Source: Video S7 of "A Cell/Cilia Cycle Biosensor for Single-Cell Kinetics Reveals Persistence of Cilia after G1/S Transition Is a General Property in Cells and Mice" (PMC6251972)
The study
The authors build a three-part reporter, Arl13bCerulean-Fucci2a, and a Cre-inducible mouse carrying it. ARL13B-Cerulean labels cilia, and two nuclear probes report cell cycle phase (mCherry for G1/G0, mVenus for S/G2/M). They use it to image cilia and cell cycle state live in cell lines, embryos and primary cultures.

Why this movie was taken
It is part of testing the reporter on cells undergoing differentiation. Primary ependymal cells from the brain ventricular zone of E18.5 R26Arl13b-Fucci2aR Tg/+; CAG-Cre Tg/+ mouse embryos, which express the reporter ubiquitously, were grown to confluency, then serum starved to induce differentiation (related still images are from day 7 of starvation). This is high-speed live confocal imaging, single panel. Only a cyan signal is visible, taken to be ARL13B-Cerulean; no nuclear signal is shown. The printed clock runs from 0.4 to 5.8 s, about 0.2 s per frame. Scale bar 10 µm.

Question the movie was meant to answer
Do the labelled cilia on differentiated ependymal cells change position or shape over a few seconds, and if so, in what way?

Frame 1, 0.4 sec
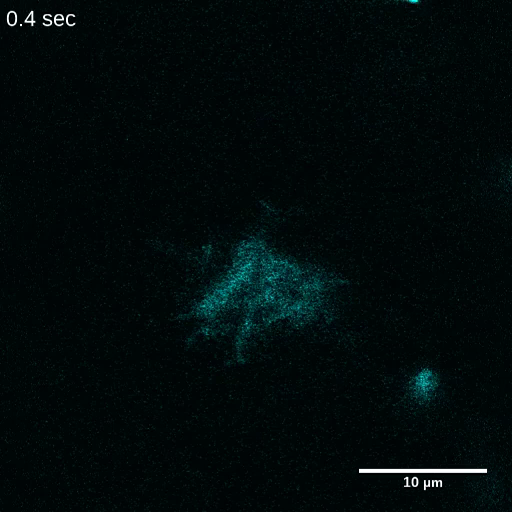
A differentiated ependymal cell appears to carry a tuft of many cilia on its apical surface, outlined by ARL13B-Cerulean, a small GTPase reporter anchored in the ciliary membrane. The signal spreads over roughly 12-13 µm, with separate strands projecting several micrometres from a dense centre where cilia overlap; a single primary cilium would give just one short rod. The cell body and nucleus are unlabelled here, so the cell's borders and cell cycle state cannot be read.

In the brain, ependymal cells arise from radial glia, leave the cell cycle and multiply their centrioles into dozens of basal bodies. Each basal body grows a motile axoneme, whose dynein arms slide neighbouring microtubule doublets to bend the cilium and move cerebrospinal fluid. Serum starvation promotes this programme in culture. The movie tests whether these labelled cilia move, and so whether they remain functional while carrying extra ARL13B.

At this moment the strands point in several directions and the centre is diffuse. That could reflect cilia moving during the scan, but overlap, defocus and weak signal would look similar, so one frame cannot establish beating. The compact spot nearby is probably another cilium seen end-on or a clump of ciliary membrane, and may serve as a stationary reference.

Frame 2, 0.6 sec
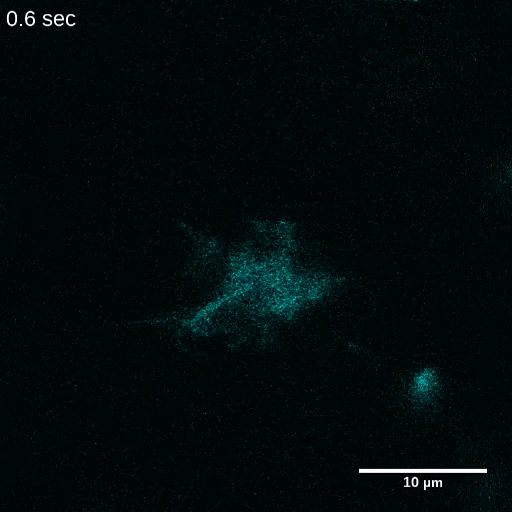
The cilia of the tuft move within 0.2 s, most likely by active beating. The strand that projected several micrometres from one side has faded to a haze. On another flank a thin strand now reaches about 3 µm beyond the earlier edge, and the strands on the opposite side have rearranged. The dense centre stays roughly in place, as expected if basal bodies hold the ciliary bases in the apical cortex while the shafts swing. The nearby compact spot has not shifted, supporting its use as a reference and arguing against stage drift.

Dynein-driven bending would explain such fast, micrometre-scale changes. Fluid pushing passive cilia is less likely, because the strands do not all shift one way, but one interval cannot exclude it. Ependymal cilia elsewhere beat at roughly 10 Hz or faster, so several strokes could fall between frames: these positions cannot give beat frequency or stroke direction. A strand that disappears may simply have left the focal plane.

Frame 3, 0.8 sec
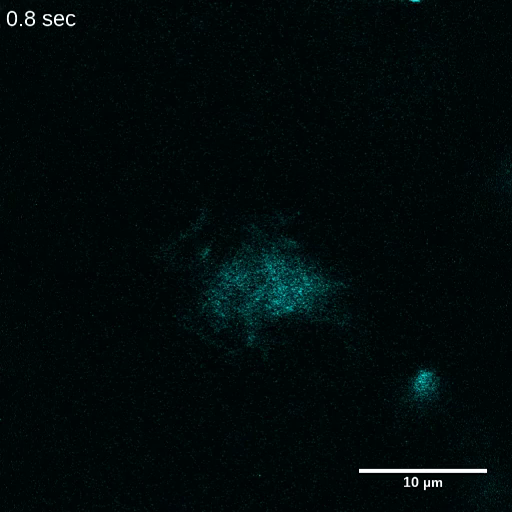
The cilia keep rearranging through a second 0.2 s interval, which strengthens the case for sustained beating over a single disturbance. The dense strand that ran about 5-6 µm from the tuft, probably several cilia lying side by side, is gone along with its thin extension, and diffuse ARL13B-Cerulean now fills that flank. The cilia there have probably splayed apart, swung through the scan or tilted out of focus. On the adjacent flank, a faint oblique segment now lies across the angle of the previous strand and appears separate from the tuft. It is most likely the outer part of a bent cilium whose base is out of focus, though line-by-line scanning of a moving shaft could also break it up.

The opposite flank keeps its tapered outline and the compact spot stays put, so the cell has not drifted. This uneven change fits dynein-driven bending from anchored bases better than uniform flow, but stroke direction and coordination between cilia remain unresolved.

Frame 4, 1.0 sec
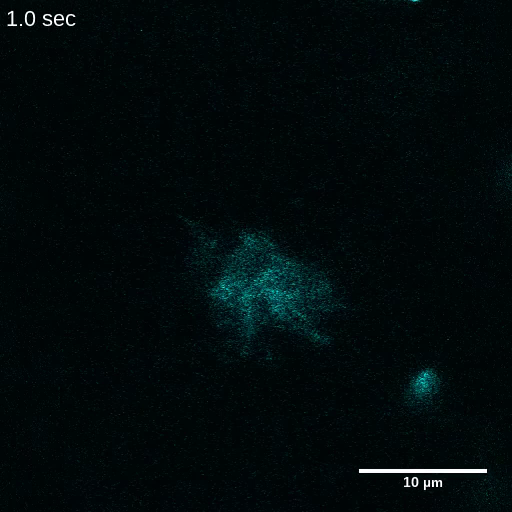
The cilia keep beating, and the flank that had held its tapered outline now joins in: its point has become blunt and diffuse. Next to it, a strand about 4-5 µm long has swung into view, angled toward the compact spot. A second strand, only a short stub before, is now a continuous shaft with a dark gap between the two. Both converge on the dense centre, as expected for shafts pivoting on anchored basal bodies. Each is probably several cilia side by side, suggesting that neighbours bend together locally.

On the far flank, the detached oblique segment is gone and a thin strand lies almost at right angles to it, pointing back to the tuft. This may be the same cilium at another phase of its stroke, but at this sampling rate individual cilia cannot be followed. The compact spot stays in place, so these opposed changes favour dynein-driven bending over drift or uniform flow.

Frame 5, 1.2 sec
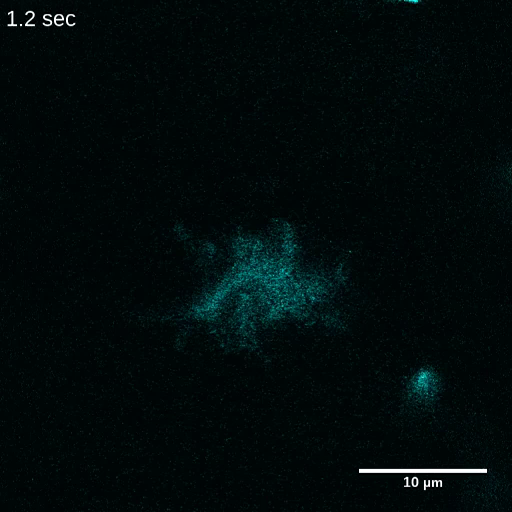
The cilia beat on, and some shafts now show curvature, which is better evidence for bending than a change in angle alone. On the flank facing away from the compact spot, cilia have gathered into a dense, arched band about 6 µm long, with a faint strand reaching roughly 4 µm beyond it. This resembles the dense strand and thin extension noted at 0.6 s, so these cilia may have returned to a similar phase of a repeating stroke, though individual cilia cannot be matched.

Meanwhile, the strand angled toward the compact spot has dispersed into haze, and another about 3 µm long has risen on the adjacent flank with a hooked tip. Dynein activity along an axoneme would produce such a bend, although movement during the scan can also make a straight shaft look curved. Cilia on different flanks still change differently, while the centre and the compact spot hold their places, so basal anchoring remains the best explanation.

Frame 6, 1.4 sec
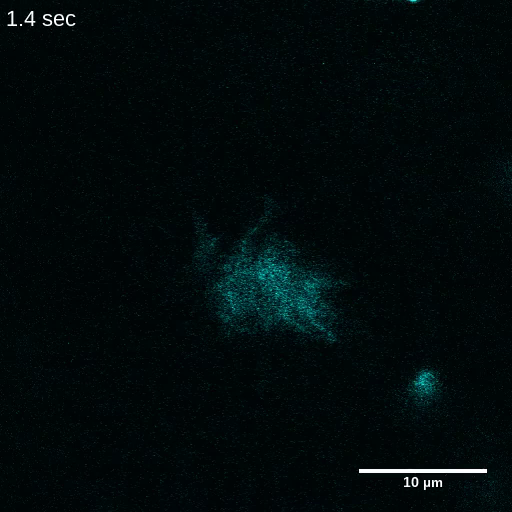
The cilia on the flank facing away from the compact spot have left their outstretched position within 0.2 s. The arched band and its faint extension are gone, and ARL13B-Cerulean now fills the gap that lay beneath the arch. The labelled area shortens by roughly 2.5 µm along that axis, from about 16 to 13 µm. Ciliary length cannot change this fast, so the shafts have probably swung back over the cell or tilted out of the focal plane.

Other cilia extend as these withdraw. A thin, slightly kinked strand, probably one or a few cilia, now reaches about 4 µm from the flank where the hooked strand stood, and a tapered bundle again points toward the compact spot, which stays in place. Withdrawal on one side with extension on others fits locally driven bending better than uniform flow. The sharper strands may be cilia near a stroke reversal, where they slow, while the haze may be cilia in mid-swing; this sampling cannot confirm that.

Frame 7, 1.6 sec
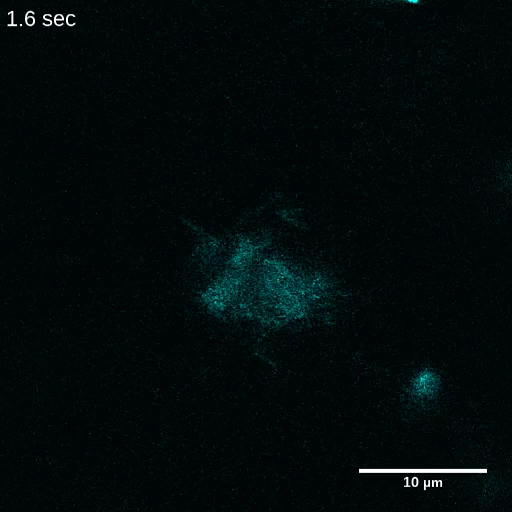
The cilia in the middle of the tuft now visibly rearrange too. The area that was densest at 1.4 s has opened into a dim cleft between two broad bundles, one along the flank facing away from the compact spot and one nearer it. Earlier notes took the steady centre as a sign of anchored bases, but ARL13B-Cerulean marks ciliary membrane rather than basal bodies, so much of that signal is probably overlapping moving shafts. Anchoring is better supported by the whole tuft staying put.

At the edges, the tapered bundle pointing toward the compact spot has gone, and a thin, bent strand reaches nearly 4 µm from a neighbouring flank that was bare. On the opposite side, a strand now lies roughly 35° from the one seen before, and the kinked strand has given way to a detached segment lying across its old line, probably the outer part of a strongly bent cilium. The compact spot remains still, so local beating still fits better than drift.

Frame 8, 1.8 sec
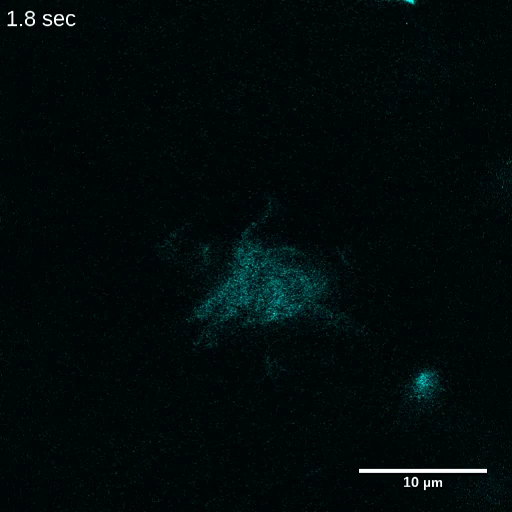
The cilia sweep back across the middle of the tuft: the cleft seen at 1.6 s has filled with ARL13B-Cerulean, which confirms that much of the central signal comes from moving shafts. On the flank where a detached segment lay, a strand about 4 µm long now joins the tuft and curves gently in two directions. Bends travelling along axonemes could give this shape, though movement during the scan could add to it.

A tapered bundle again reaches toward the compact spot, which has not moved. Cilia pointed that way at 1.0 and 1.4 s but not at 1.2 or 1.6 s. This alternation suggests a repeating stroke, but at about five frames per second it could be a faster beat sampled stroboscopically, so 0.4 s should not be read as the beat period. Elsewhere, two blunt bundles have spread apart and neighbouring thin strands have broken into faint fragments, probably as shafts cross the focal plane. Coordination across the tuft remains unresolved.

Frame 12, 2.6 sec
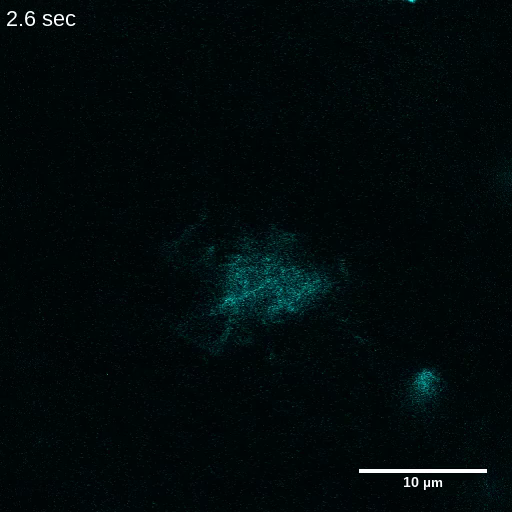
The ependymal cell keeps its cilia beating for another 0.8 s, and one outlying cilium now gives a better view of anchoring and bending. On the flank facing away from the compact spot, a short segment stays within about 0.3 µm of one place while the thin shaft beyond it changes angle. At 2.0 s the shaft runs outward from this segment, but from 2.2 to 2.6 s it lies steeply across its former line. Its far end then seems to curve faintly back toward the segment, as if the cilium were folded into a hook. That path is roughly 8-9 µm long, about the length of one mouse ependymal cilium (median 8.8 µm; PMC10924229), though a second cilium crossing the first could look similar. The segment is probably the proximal part, held by its basal body. The similar later positions could mean a pause or a fast beat caught repeatedly at one phase.

Two side bundles splay outward at 2.0 s. One withdraws, forms a dense projection at 2.4 s and disperses by 2.6 s into a faint fan with a short strand. Cilia toward the compact spot reach out at both 1.8 and 2.0 s, so the apparent 0.4 s alternation noted earlier does not hold. Coordination across the tuft stays unresolved.

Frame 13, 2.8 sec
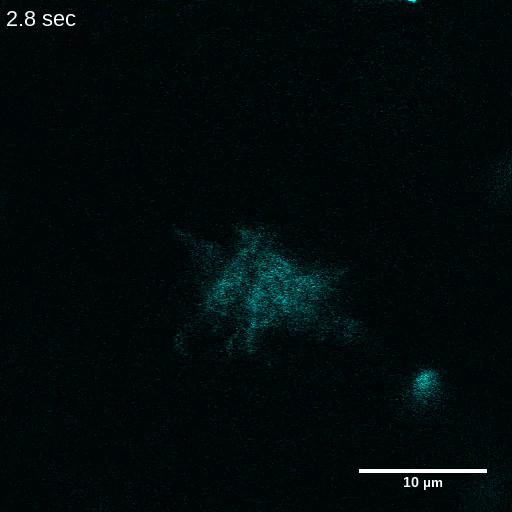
The outlying cilium swings back to its outward position, so its beat has not stopped. Its shaft, which lay steeply across its former line from 2.2 to 2.6 s, has turned by roughly 70° and again runs outward about 3-4 µm from the same proximal patch, much as at 2.0 s. This return supports a repeating stroke about a fixed base, but it still cannot tell a brief pause from a fast beat caught at similar phases.

Cilia in the middle of the tuft have moved as well. The dense oblique band of overlapping shafts has gone, and a dim cleft about 4-5 µm long now separates two bundles, similar to the opening at 1.6 s. On the neighbouring flank, short strands now hang close together with a curved segment further out, while a faint, broad bundle extends toward the compact spot, which stays put. These differing local changes again fit active bending, though no ordered wave across the tuft can be made out.

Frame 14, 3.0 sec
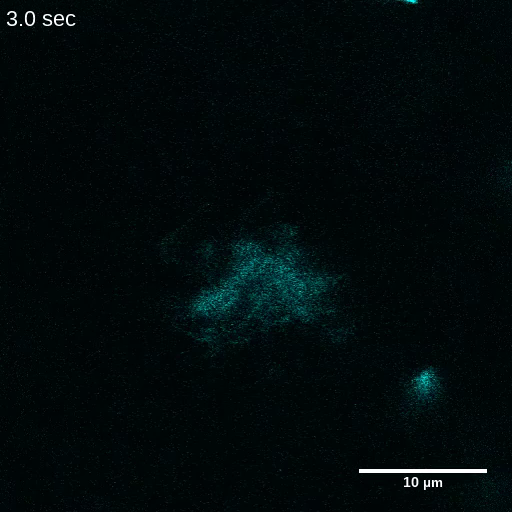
The cilia swing again within 0.2 s, and the cleft that divided the middle of the tuft closes over much of its length as shafts sweep across it. One flank bundle now forms a dense band about 6-7 µm long that runs into the main mass, with a shallower gap opening along its inner side. Cilia probably converged here in similar positions, so their ARL13B-Cerulean signals overlap. The short strands hanging from the neighbouring flank have withdrawn or left focus, leaving bare space and a faint haze to one side, and the bundle reaching toward the compact spot has thinned to a faint patch.

The outlying cilium keeps its proximal patch within about 0.2 µm while its straight outward shaft is replaced by a faint curved one lying crosswise about 3 µm further out. This closely repeats the pose held at 1.8 s and from 2.2 to 2.6 s, so the shaft has probably bent back to the same phase of its stroke, with its middle out of focus, rather than being a different cilium. Such returns about one place again support basal anchoring. The compact spot stays put, so drift cannot explain these changes.

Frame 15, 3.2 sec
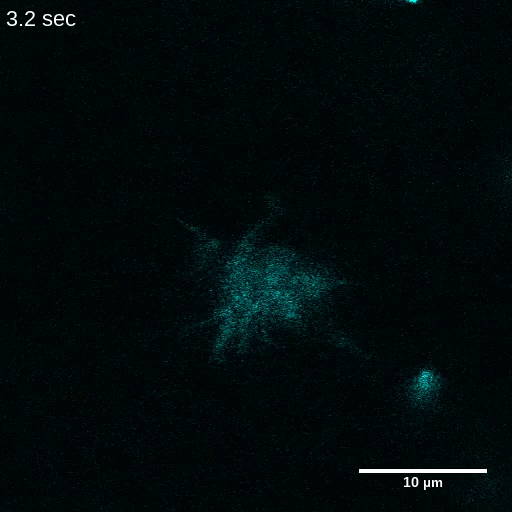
The tuft's cilia swing into a splayed pose within 0.2 s, with separate shafts reaching outward on nearly every side. The dense band seen at 3.0 s has dispersed. In its place, cilia point outward in several roughly parallel strands, the strongest about 4 µm long and turned by some 30° from the band, so neighbours have probably bent in the same direction. On the opposite flank a strand extends about 4 µm and ends in a hook, consistent with a bend near the tip. Another thin strand reaches toward the unmoving compact spot, where only a faint patch lay.

The outlying cilium's straight shaft returns, about 3 µm long, and the segment seen further out has gone, so that segment may have been its bent outer part. Its proximal patch now sits roughly 0.6 µm from its last position, so it probably includes moving lower shaft, not just the fixed base. Extension in many directions at once argues against uniform flow, but it does not show that the whole tuft beats in phase.

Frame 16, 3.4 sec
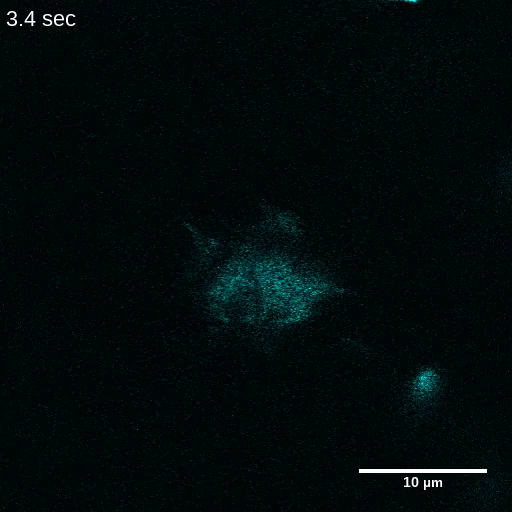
The tuft's cilia leave their splayed pose within 0.2 s, and most shafts gather into a compact, rounded mass, which shows that the splay was one passing phase of the beating. The parallel strands seen at 3.2 s have withdrawn by about 3 µm, leaving only haze beyond the edge. Above their former tips, a dim hollow 2-3 µm wide has opened inside the mass. Those neighbouring cilia have probably swung back over the cell together or tilted out of focus.

On the opposite flank, the hooked strand has become a detached patch about 2 µm across with a fine tip, perhaps the outer parts of bent cilia whose middles are out of focus. The strand toward the compact spot has thinned to a faint segment.

The outlying cilium barely changes, its shaft turning by perhaps 10-15° from nearly the same proximal patch, and the pointed bundle on another flank also persists. This contrast suggests locally grouped motion rather than one tuft-wide phase, although sparse sampling can make a beating cilium look still.

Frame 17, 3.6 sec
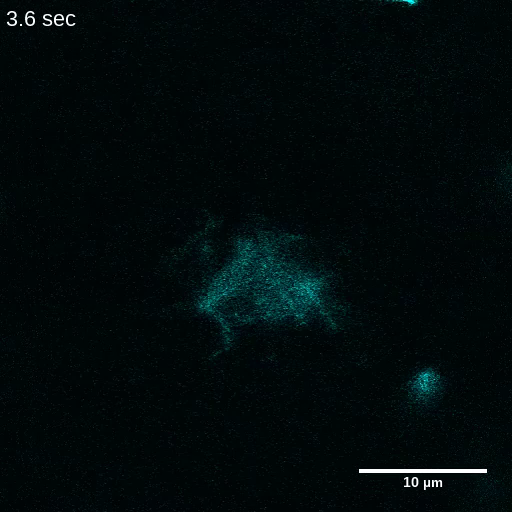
The tuft's cilia leave their compact pose within 0.2 s, and one strand now gives some of the clearest evidence so far that the shafts bend. It extends about 5 µm from the flank that the parallel strands had left and turns through nearly 90° along its length. An axoneme whose dynein activity differs along its length could take this form, but crossing cilia or movement during the scan could also make the sharp kink near its tip.

Next to it, shafts gather into a dense oblique band bordering the dim hollow, which persists. The pointed bundle that had held still has given way to a dense patch with a strand turned some 50° toward the unmoving compact spot, so that bundle's stillness was temporary. The outlying cilium has also moved: its outward shaft is gone, and a faint shaft almost 5 µm long lies steeply across the former line, passing nearer the proximal patch than in its earlier crosswise poses. It has probably bent back, caught at a different moment of that part of the stroke. These simultaneous but different changes support local beating, without showing coordination across the tuft.

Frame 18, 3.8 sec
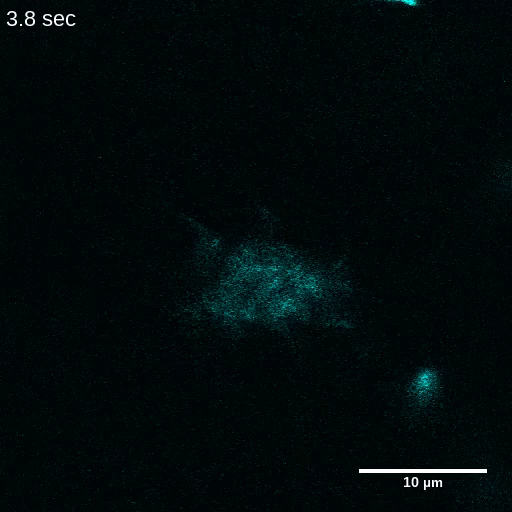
The cilia swing back across the dim hollow, closing it within 0.2 s, so that gap, which had lasted through 3.4 and 3.6 s, was another passing arrangement of shafts rather than a bare patch of apical surface. The dense oblique band beside it has dispersed and the sharply bent strand has gone, leaving a mottled mass with ARL13B-Cerulean spread more evenly. These cilia have probably separated from one another or moved during the scan, lowering the local overlap.

The outlying cilium again shows a straight shaft, about 3 µm long, running outward much as at 2.8 and 3.4 s. Its return from the crosswise pose of 3.6 s supports a repeating stroke between bent and extended positions. A faint, curved strand also rises from the neighbouring flank, while the strand angled toward the compact spot gives way to a short segment at a shallower angle. The spot itself stays put, so local beating still fits best, with stroke frequency and coordination unresolved.

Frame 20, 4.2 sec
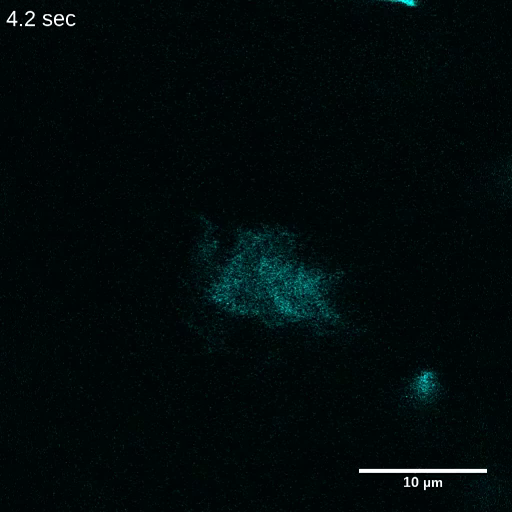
The cilia go from a compact core fringed with thin shafts to a broader mass within about 0.2 s, so beating continues. At 4.0 s the dense core shrinks to about 9 by 6 µm, while faint strands reach outward on several flanks. One straight segment about 3 µm long points toward the compact spot, separated from the core by a dim gap, and is probably the outer part of a cilium whose lower shaft is out of focus.

By 4.2 s that segment has given way to a tapered bundle on the same flank. On the opposite flank, where only thin, broken strands had stood, cilia form a blunt bundle about 4-5 µm wide reaching some 2 µm further out. Neighbours there have probably swung together, supporting local grouping without showing a wave.

The outlying cilium holds its pose until 4.0 s, then steepens by roughly 20-30° as its proximal patch blurs, so its stillness was again brief or a sampling effect. The compact spot's centre stays put, excluding drift.

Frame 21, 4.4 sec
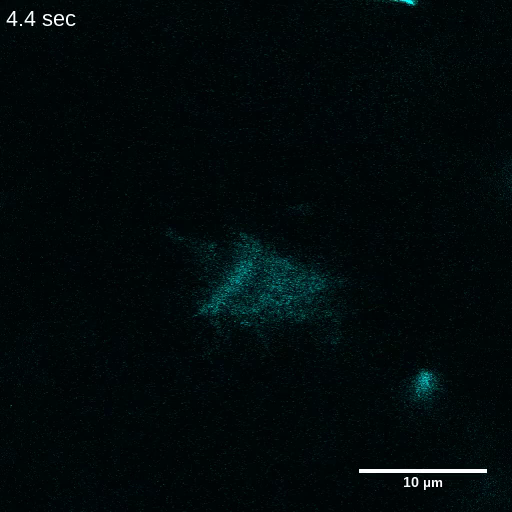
The beating cilia line up along the flank facing away from the compact spot, turning two vague patches of ARL13B-Cerulean into one dense, nearly straight band about 6 µm long and 1-1.5 µm wide. The rest of the tuft becomes dimmer and more even, so several neighbouring shafts have probably swung into overlapping positions here while others spread apart. The blunt bundle beside it has withdrawn by 2-3 µm over much of its width, leaving a sloping edge and a faint segment beyond it, perhaps the outer part of a cilium whose middle is out of focus.

The outlying cilium swings back outward: its shaft turns by roughly 50-60°, carrying the visible tip nearly 3 µm, while its proximal patch stays within about 0.3 µm. That contrast again supports pivoting or bending about an anchored base. The tapered bundle toward the unmoving compact spot has also dispersed. Local alignment alone does not show a shared beat phase or a travelling wave.

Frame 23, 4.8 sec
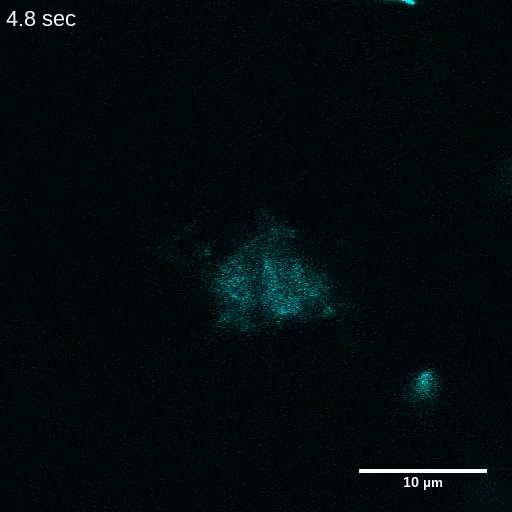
The beating cilia in the middle of the tuft pass from a crowded pose to a divided one. The aligned band seen at 4.4 s disperses by 4.6 s into a compact, roughly triangular mass fringed with thin strands. By 4.8 s a dim cleft about 4-5 µm long separates two broad bundles, while other shafts arch over one end of it. Similar clefts appeared at 1.6 and 2.8 s, so groups of neighbouring cilia may repeatedly swing apart here, but these three sightings do not give a period.

The outlying cilium's shaft steepens by about 30° at 4.6 s. By 4.8 s its proximal patch has lost the attached shaft, and a faint segment lies across the former line further out, probably the cilium's bent outer part. The patch shifts about 0.6 µm, again suggesting that it includes moving lower shaft above the base. The compact spot stays put, so drift cannot explain this, and local bending still fits best.

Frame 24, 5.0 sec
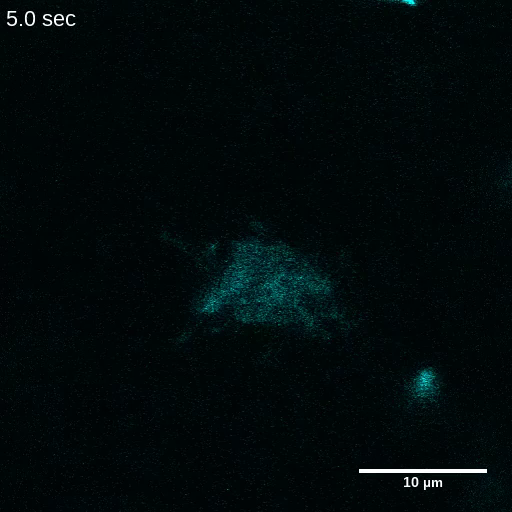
The cilia sweep back across the middle of the tuft within 0.2 s, filling the cleft seen at 4.8 s with more evenly spread ARL13B-Cerulean. The two-bundle arrangement was therefore another passing pose. On the flank facing away from the compact spot, shafts gather into a tapered band about 4 µm long. A faint segment lies 2-3 µm beyond its tip on nearly the same line, probably the outer part of a cilium whose middle is out of focus. On the opposite flank, thin strands now fan out where a small dense patch stood, while the compact spot stays put. Extension on opposite sides again fits local bending better than uniform flow.

A straight outer shaft, about 3 µm long, reappears at the outlying cilium. Its line misses the patch called proximal by roughly 1 µm, so the cilium may curve near its base, or the patch may belong to a neighbour. Earlier use of that patch as evidence of anchoring should be treated cautiously.

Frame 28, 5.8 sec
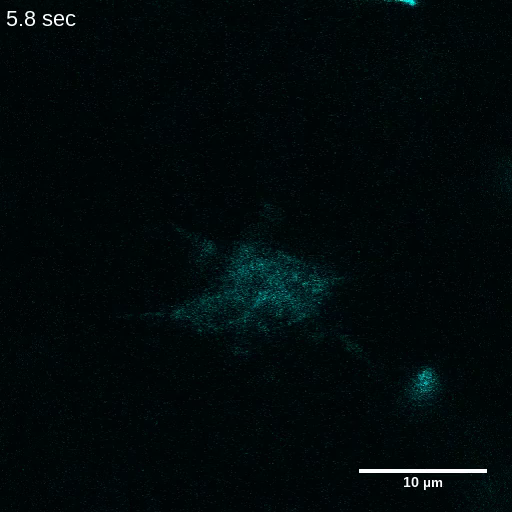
The ependymal cell's cilia are still beating when the recording ends. The tapered band sharpens at 5.2 s, the tuft splays by 5.4 s, and at 5.6 s shafts gather into a band again, with a faint thin strand already reaching about 4 µm beyond it. By 5.8 s the band has broadened into a point with that strand now distinct, while a separate segment about 3 µm long points toward the unmoving compact spot. The outlying cilium lies bent across its former line at 5.4 s, stands steeply and joins its proximal patch at 5.6 s, then swings outward by roughly 50°, easing the doubt raised at 5.0 s that the patch belongs to a neighbour.

Across the whole recording, similar tuft poses return about every 0.65 s, at nearly the same rate in the first and second halves. This is probably a faster regular beat seen stroboscopically, since mouse ependymal cilia beat at about 22 Hz at room temperature (PMC9178357). A steady rhythm shared by several parts of the tuft makes dynein-driven motility a better explanation than irregular flow, and shows that ARL13B-Cerulean does not prevent movement. True beat frequency, stroke shape and fluid transport remain untested; they would need faster imaging and unlabelled controls.

